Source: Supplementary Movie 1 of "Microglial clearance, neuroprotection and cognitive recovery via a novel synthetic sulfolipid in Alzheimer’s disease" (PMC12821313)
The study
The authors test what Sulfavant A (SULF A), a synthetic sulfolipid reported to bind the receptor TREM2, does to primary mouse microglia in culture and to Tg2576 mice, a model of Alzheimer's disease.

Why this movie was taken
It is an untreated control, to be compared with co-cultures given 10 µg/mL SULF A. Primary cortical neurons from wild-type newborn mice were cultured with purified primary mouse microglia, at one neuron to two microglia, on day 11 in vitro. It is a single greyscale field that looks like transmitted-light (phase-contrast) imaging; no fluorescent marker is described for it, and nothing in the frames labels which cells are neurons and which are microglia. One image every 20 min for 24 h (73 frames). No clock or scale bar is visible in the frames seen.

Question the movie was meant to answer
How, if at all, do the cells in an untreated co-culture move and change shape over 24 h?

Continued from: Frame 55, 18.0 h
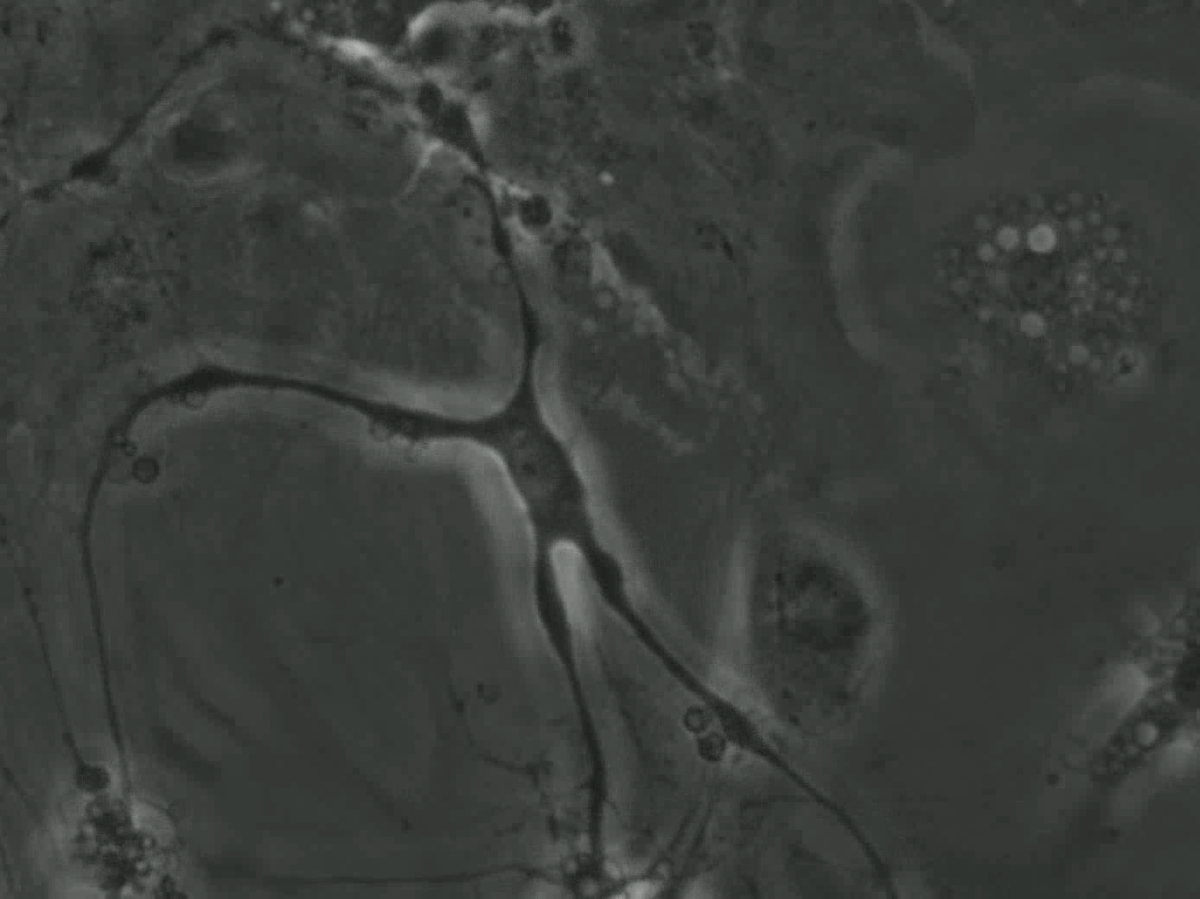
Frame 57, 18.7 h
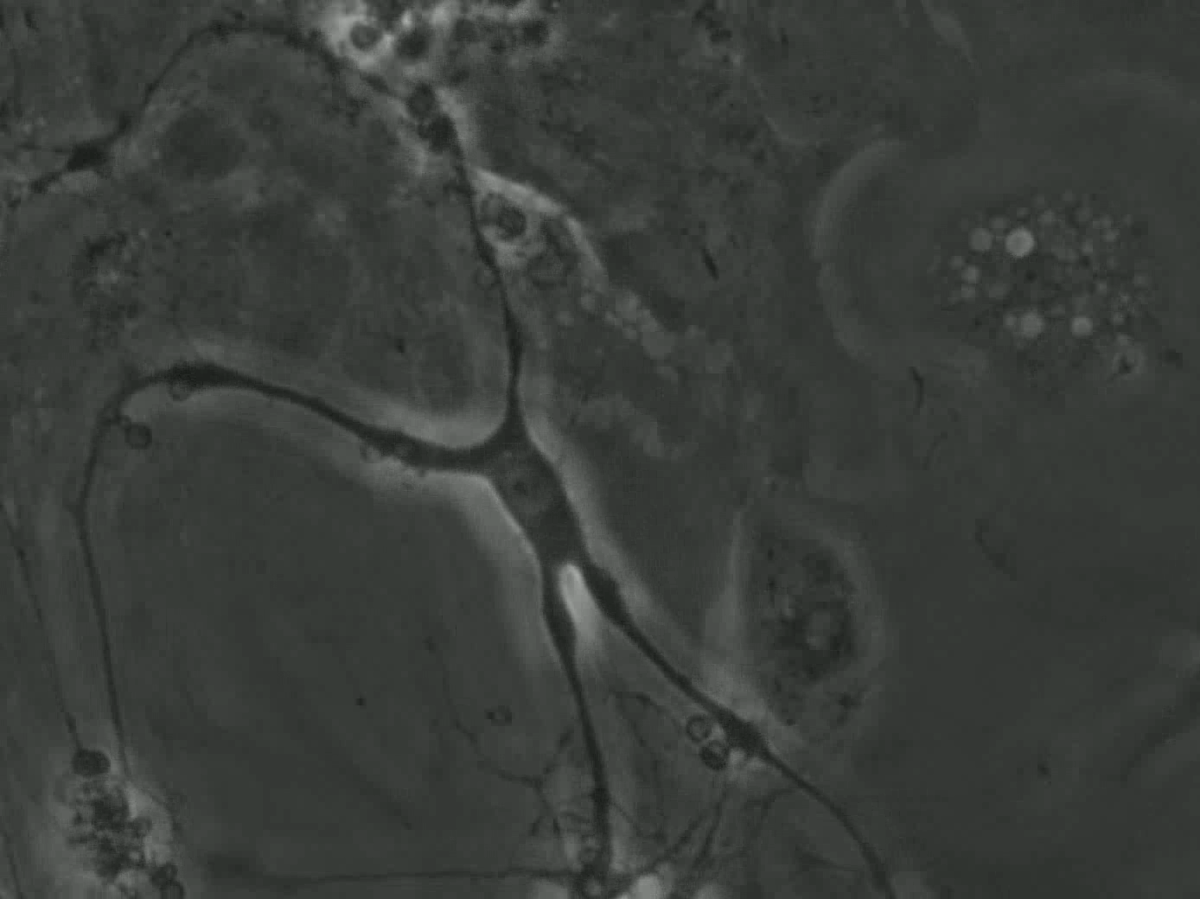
The granular cell beside the neuron's upper process draws itself together again. A bright, refractile margin forms by 18.3 h, running from the shaft around the dark round body and into the vesicle strip, and it persists at 18.7 h, when a second ring-like inclusion is clearer. The round body therefore probably lies within or beneath this cell, perhaps as its nucleus or a large vacuole. It sits very close to the shaft, which stays continuous, and no uptake is visible.

The neuron's soma keeps sliding away from the cluster, with the fork between its lower and branched processes moving along with it. The upper process lengthens and straightens, and the lateral process slopes more steeply into the soma. The lateral bend no longer draws inward, so this process may resist the movement more. Its outer attachment is not fixed, however: the granular clump where its far end inserts creeps toward the bend, either crawling or being pulled.

The vacuole-packed cell finishes its withdrawal and leaves the field by 18.7 h. The upper vacuolated cell's skirt becomes lobed and edges toward the neuron. In the oval cell, granules redistribute around a probable nucleus, consistent with a living cell. More fine neurites appear near the lower process's end, through growth or focus.

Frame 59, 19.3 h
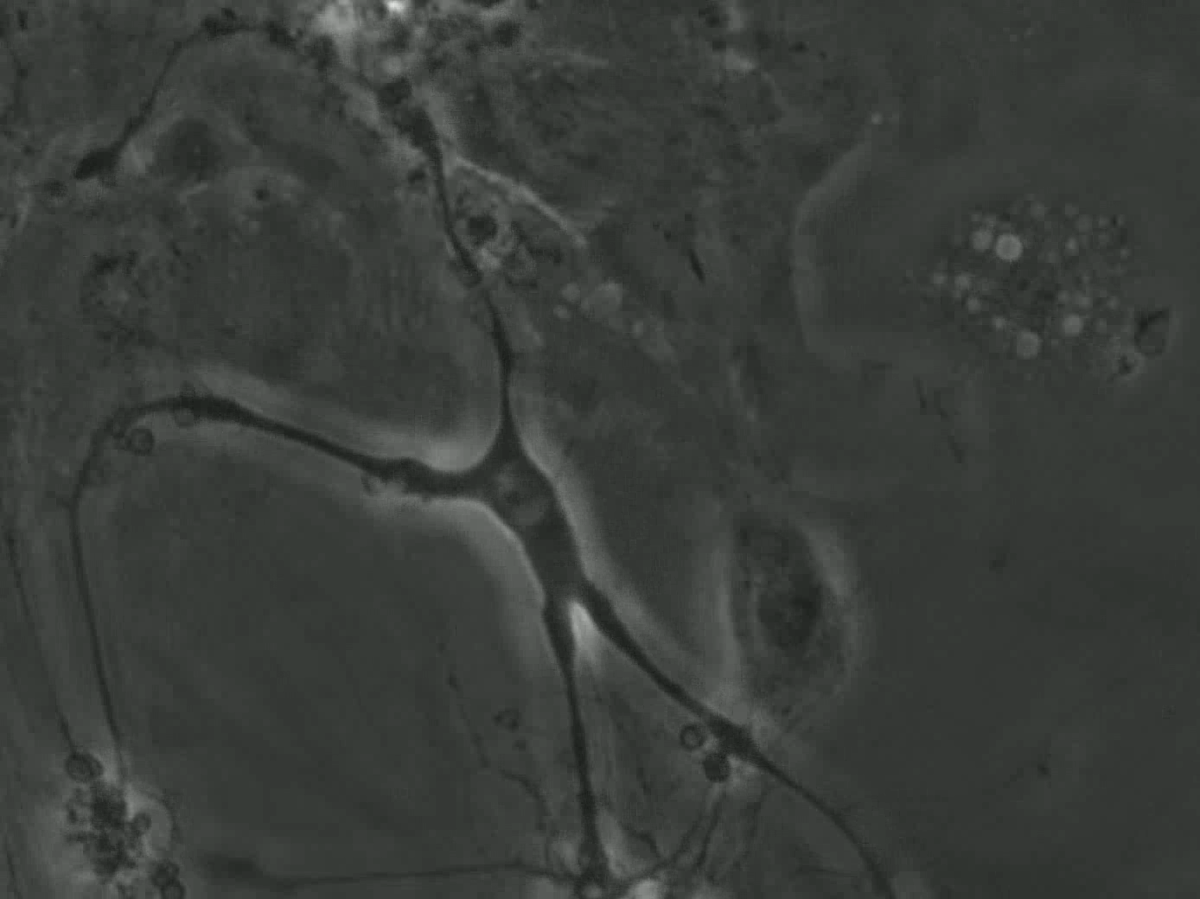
The neuron's soma slows its slide and lengthens instead. Its nucleus moves little, but the fork between its lower and branched processes moves outward several times as far, most clearly by 19.3 h, so cytoplasm has probably advanced into that angle or the two bases have drawn together. The lateral process is carried down with the soma at about the same slope, while its stretch from the outer swelling to the soma shortens and thickens near the soma, suggesting eased tension. The upper shaft swings toward the lateral side and bows, with a slight kink at a round body on it. The granular neighbour's dark inclusion and refractile margin move with it, consistent with adhesion between them, while its vesicle strip breaks up. The shaft stays continuous, and no uptake is visible.

The oval granular cell moves toward the neuron and rounds slightly as its probable nucleus is obscured by a darker centre. The upper vacuolated cell's skirt advances again. A dark body appears on its far side only at 19.3 h, perhaps arriving debris or a small cell. Several fine neurites near the lower process fade, making focus a likelier explanation than growth for their earlier appearance.

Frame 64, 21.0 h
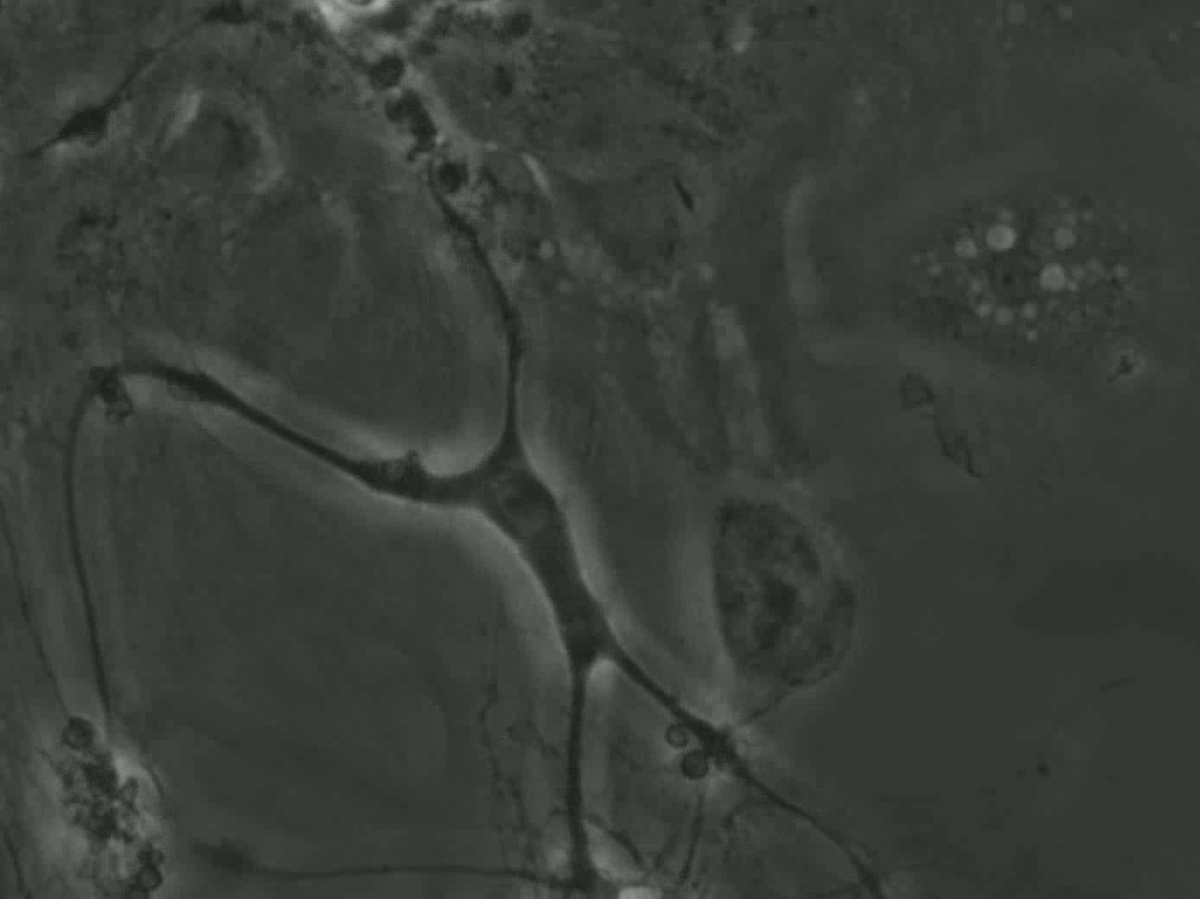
The neuron keeps enlarging its body between the lower and branched processes. The notch there shallows quickly until 20.0 h, then more slowly, while the nucleus hardly moves; the fork ends about three and a half nuclear widths from the nucleolus. Cytoplasm has probably advanced into the angle, or the two process bases are zippering together. A small bump rises on the lateral process near the soma by 20.0 h and persists, perhaps an actin-based protrusion or an attached body. That process's bend moves outward and sharpens into a corner, with the round bodies bunched there, so tension has probably shifted again.

The granular neighbour's dark inclusion moves toward the cluster from 20.3 h and ends on the upper shaft as the refractile margin fades. The shaft bows but stays continuous, and no uptake is visible.

The oval granular cell darkens at 20.0 h, then broadens, with a thin strand reaching the branched process by 21.0 h, consistent with renewed spreading. Beside the upper vacuolated cell, the dark body thins at 19.7 h and is gone by 20.0 h, and separate fragments change position, favouring loose debris over a small cell; a small fixed speck below its place was there from the start.

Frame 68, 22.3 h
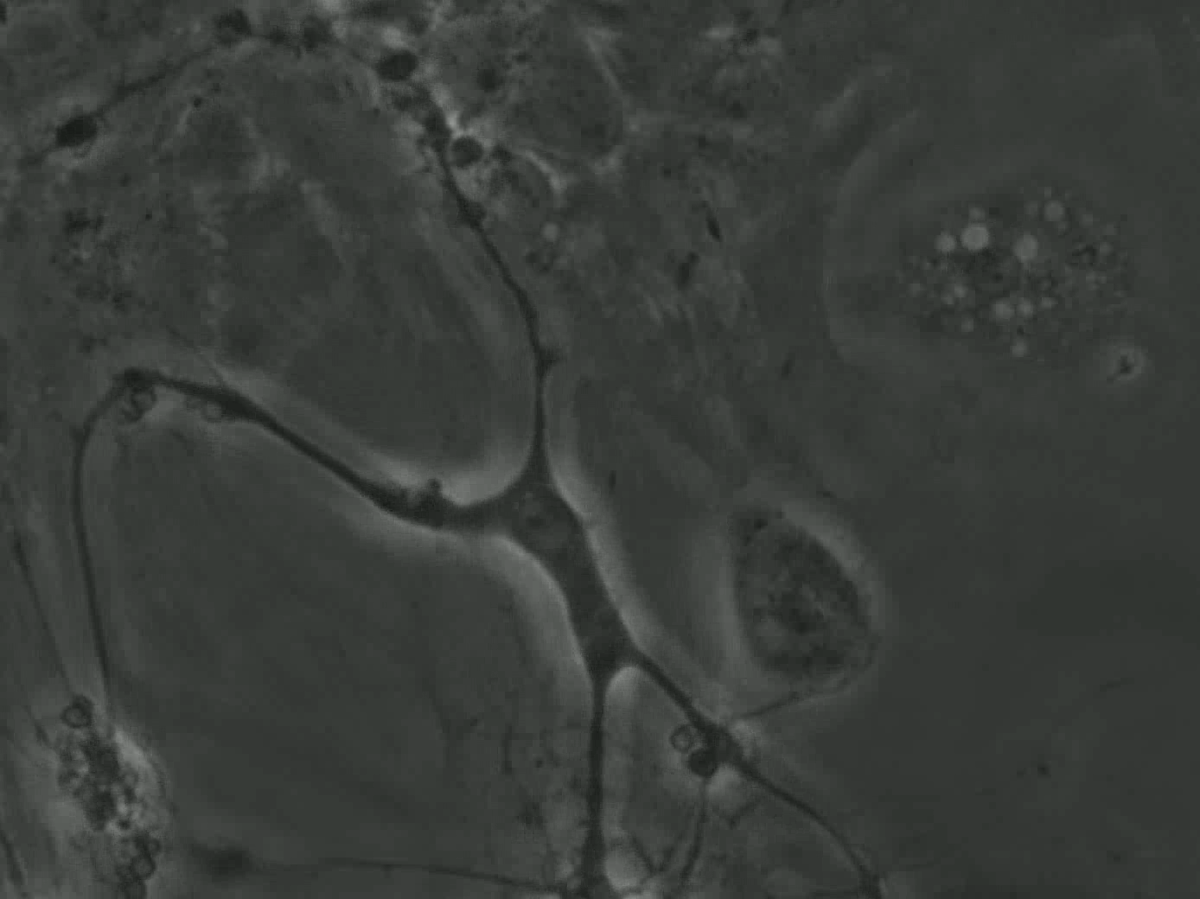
The neuron's soma resumes sliding toward its branched process. Nucleus and fork move the same way, the nucleus slightly further, whereas the outer branched process and its two round bodies scarcely shift, so the segment between them shortens. The lateral bend is drawn inward. The far end of that process stays attached to the granular clump, but the clump itself has been creeping toward the bend, so only the branched side behaves like a firm adhesion. This pattern fits a soma pulled toward it. The bump near the soma travels with the lateral process, so it is part of it or attached. On the upper shaft, a swelling sharpens into a side spur by 22.0 h, perhaps an actin-based protrusion.

The oval granular cell shifts from the neuron and narrows, with a stronger halo by 22.3 h, consistent with renewed contraction; its thin strand still reaches the branched process. The upper vacuolated cell withdraws its neuron-facing skirt as its vacuoles move toward that side. Nearby strand-like debris fades at 21.3 h and disappears by 22.0 h; no uptake is visible, and drift or defocus could explain its loss.

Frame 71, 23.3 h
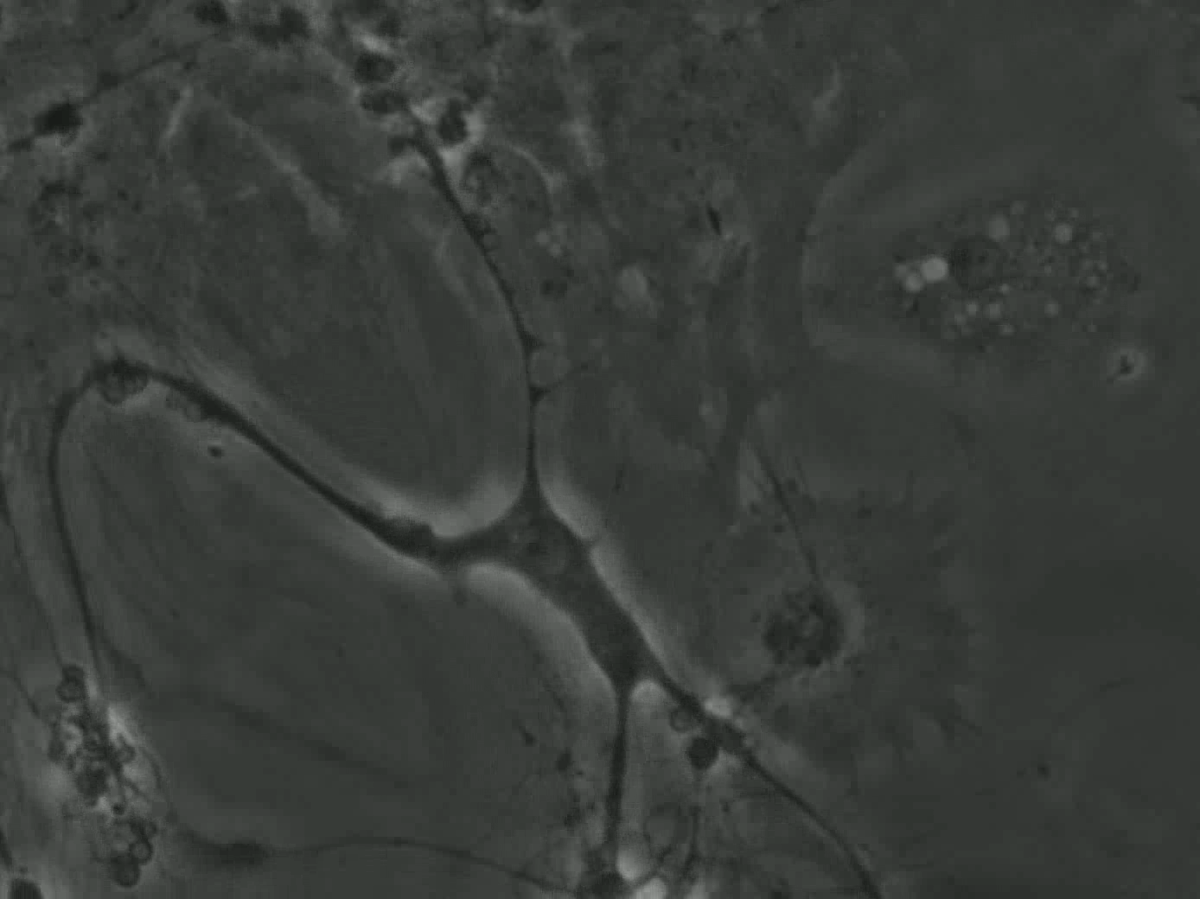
The oval granular cell beside the neuron's branched process spreads abruptly. It is still compact and haloed at 22.7 h, but by 23.0 h its halo has gone, its granules have gathered into a small central cluster, and a very thin apron with radial streaks reaches about twice as far out, away from the neuron, as the old margin did. Flattening this complete within 20 min fits released contractility plus actin-driven spreading, so the narrowing at 22.3 h may have been reversible. Rupture or a dying cell's collapse is the alternative; the wide new apron argues against simple emptying, but its persistence at 23.3 h cannot by itself show that the cell is alive. A strand still reaches the branched process, and by 23.3 h another fine strand reaches the cell from its other side.

The neuron's soma keeps sliding away from the cluster while the fork moves toward the outer branched process, whose round bodies hardly shift, further supporting a firm adhesion there. The lateral bump flattens, and a short spike appears opposite it by 23.0 h, probably actin-based. The upper shaft's cluster end swings sideways but stays continuous.

The upper vacuolated cell extends its skirt toward the neuron again; its large vacuoles gather on that side beside a clearer probable nucleus.

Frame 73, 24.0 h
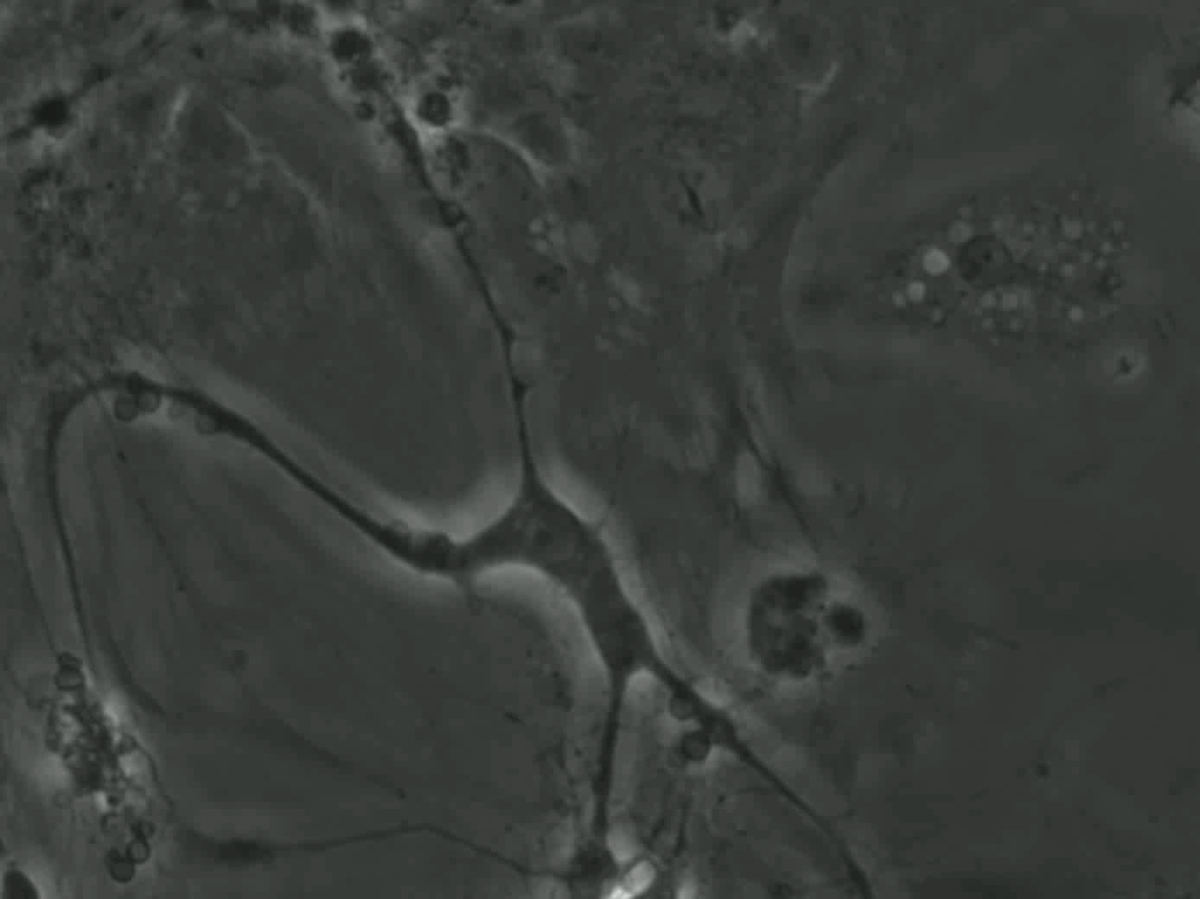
The oval granular cell, probably a phagocyte, thickens again around a dark body whose origin the film leaves open. Its apron is still spread at 23.7 h, when a small, dark, haloed body appears beside the granule cluster on the side away from the neuron. By 24.0 h the apron has largely faded, the strand to the branched process is no longer visible, and the cell is thicker, darker and indented around that body. Reversible actomyosin contraction after spreading fits. The indentation resembles a phagocytic cup, but the body is not seen enclosed and could be the cell's own bleb or lobe, and shrinkage with blebbing would also fit a dying cell. The film ends before these can be told apart.

The neuron stays intact. Its upper shaft swings toward the lateral side and straightens, while the lateral process gathers a dark, oval swelling near the soma, perhaps redistributed cytoplasm or an attached body.

The upper vacuolated cell advances its skirt further, its probable nucleus now clearer among dispersed vacuoles. Untreated, this culture ends with glia that have moved and changed shape throughout and an attached neuron.

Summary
This untreated co-culture holds motile, shape-changing glia around a probable neuron that stays attached while its body moves. Unequal process tension against adhesions, with actin remodelling, probably moves the soma. The neuron starts compact, with four main processes (0.0 h). Its nucleus first moves away from the granular cluster and slightly toward the lateral process (0–4.3 h), then toward the branched process, and reverses after 8.3 h. The soma fills the angle between its upper and branched processes by 12.7 h. From 13.7 h the fork between its lower and branched processes moves outward, fastest between 18.7 and 20.0 h. The soma itself slides away from the cluster only from 17.0 h. By 24.0 h it is a long wedge, all four processes still attached.

The glia, probably including microglia, move faster. One vacuolated cell arrives by 1.7 h and has almost left by 10.3 h; a similar cell, perhaps the same one, makes a sortie near 17.3 h. The upper vacuolated cell repeatedly spreads and contracts. The oval granular cell rounds at 15.0 h, respreads, flattens abruptly at 23.0 h and compacts at 24.0 h.

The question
The movie answers this partly. Untreated cells clearly move and reshape: glia crawl (8.3–10.3 h), extend and withdraw (17.0–18.7 h), and spread or contract within 20–40 min (6.3–7.0, 14.7–15.3 and 22.7–24.0 h), while the neuron remodels over hours without losing a main process (0.0, 13.7 and 24.0 h). Glia and neuron touch repeatedly without visible damage. Engulfment is never shown; the indentation at 24.0 h is only suggestive, and death of that cell is not excluded. Cell identities rest on shape, and one field cannot represent the culture. The companion untreated field also shows a process-bearing soma that moves and reshapes over hours, so this is not peculiar to one cell. Alone, this film is a baseline and says nothing about SULF A's effect.

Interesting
1. The fork between the neuron's lower and branched processes moves from half a nuclear width to about three and a half nuclear widths from the nucleolus (13.7–21.0 h), starting before the soma slides. The branched side holds, but the granular clump at the far end of the lateral process creeps toward its bend. This could be cytoplasm advancing, or process bases zippering together. The shape change is certain, the mechanism not. Test: live membrane, tubulin and actin labels, and laser-cutting single processes to measure recoil.

2. The oval granular cell flattens within 20 min, its margin away from the neuron reaching about twice as far out, and compacts within another hour (22.7–24.0 h), ending indented around a dark body. This could be a contractility switch, perhaps with early phagocytosis, or the start of death; I am sure of the shape change, unsure of its meaning. Test: Iba1 staining after imaging, a live actin reporter, myosin II inhibition, pH-sensitive labelled debris and a viability dye.

3. The upper vacuolated cell keeps large vacuoles for 24 h while it spreads and retracts. It may carry a heavy endolysosomal load yet stay motile; moderately sure of persistence, unsure of contents. Test: lysosomal and lipid dyes, LAMP1 staining, and comparison with microglia cultured alone.

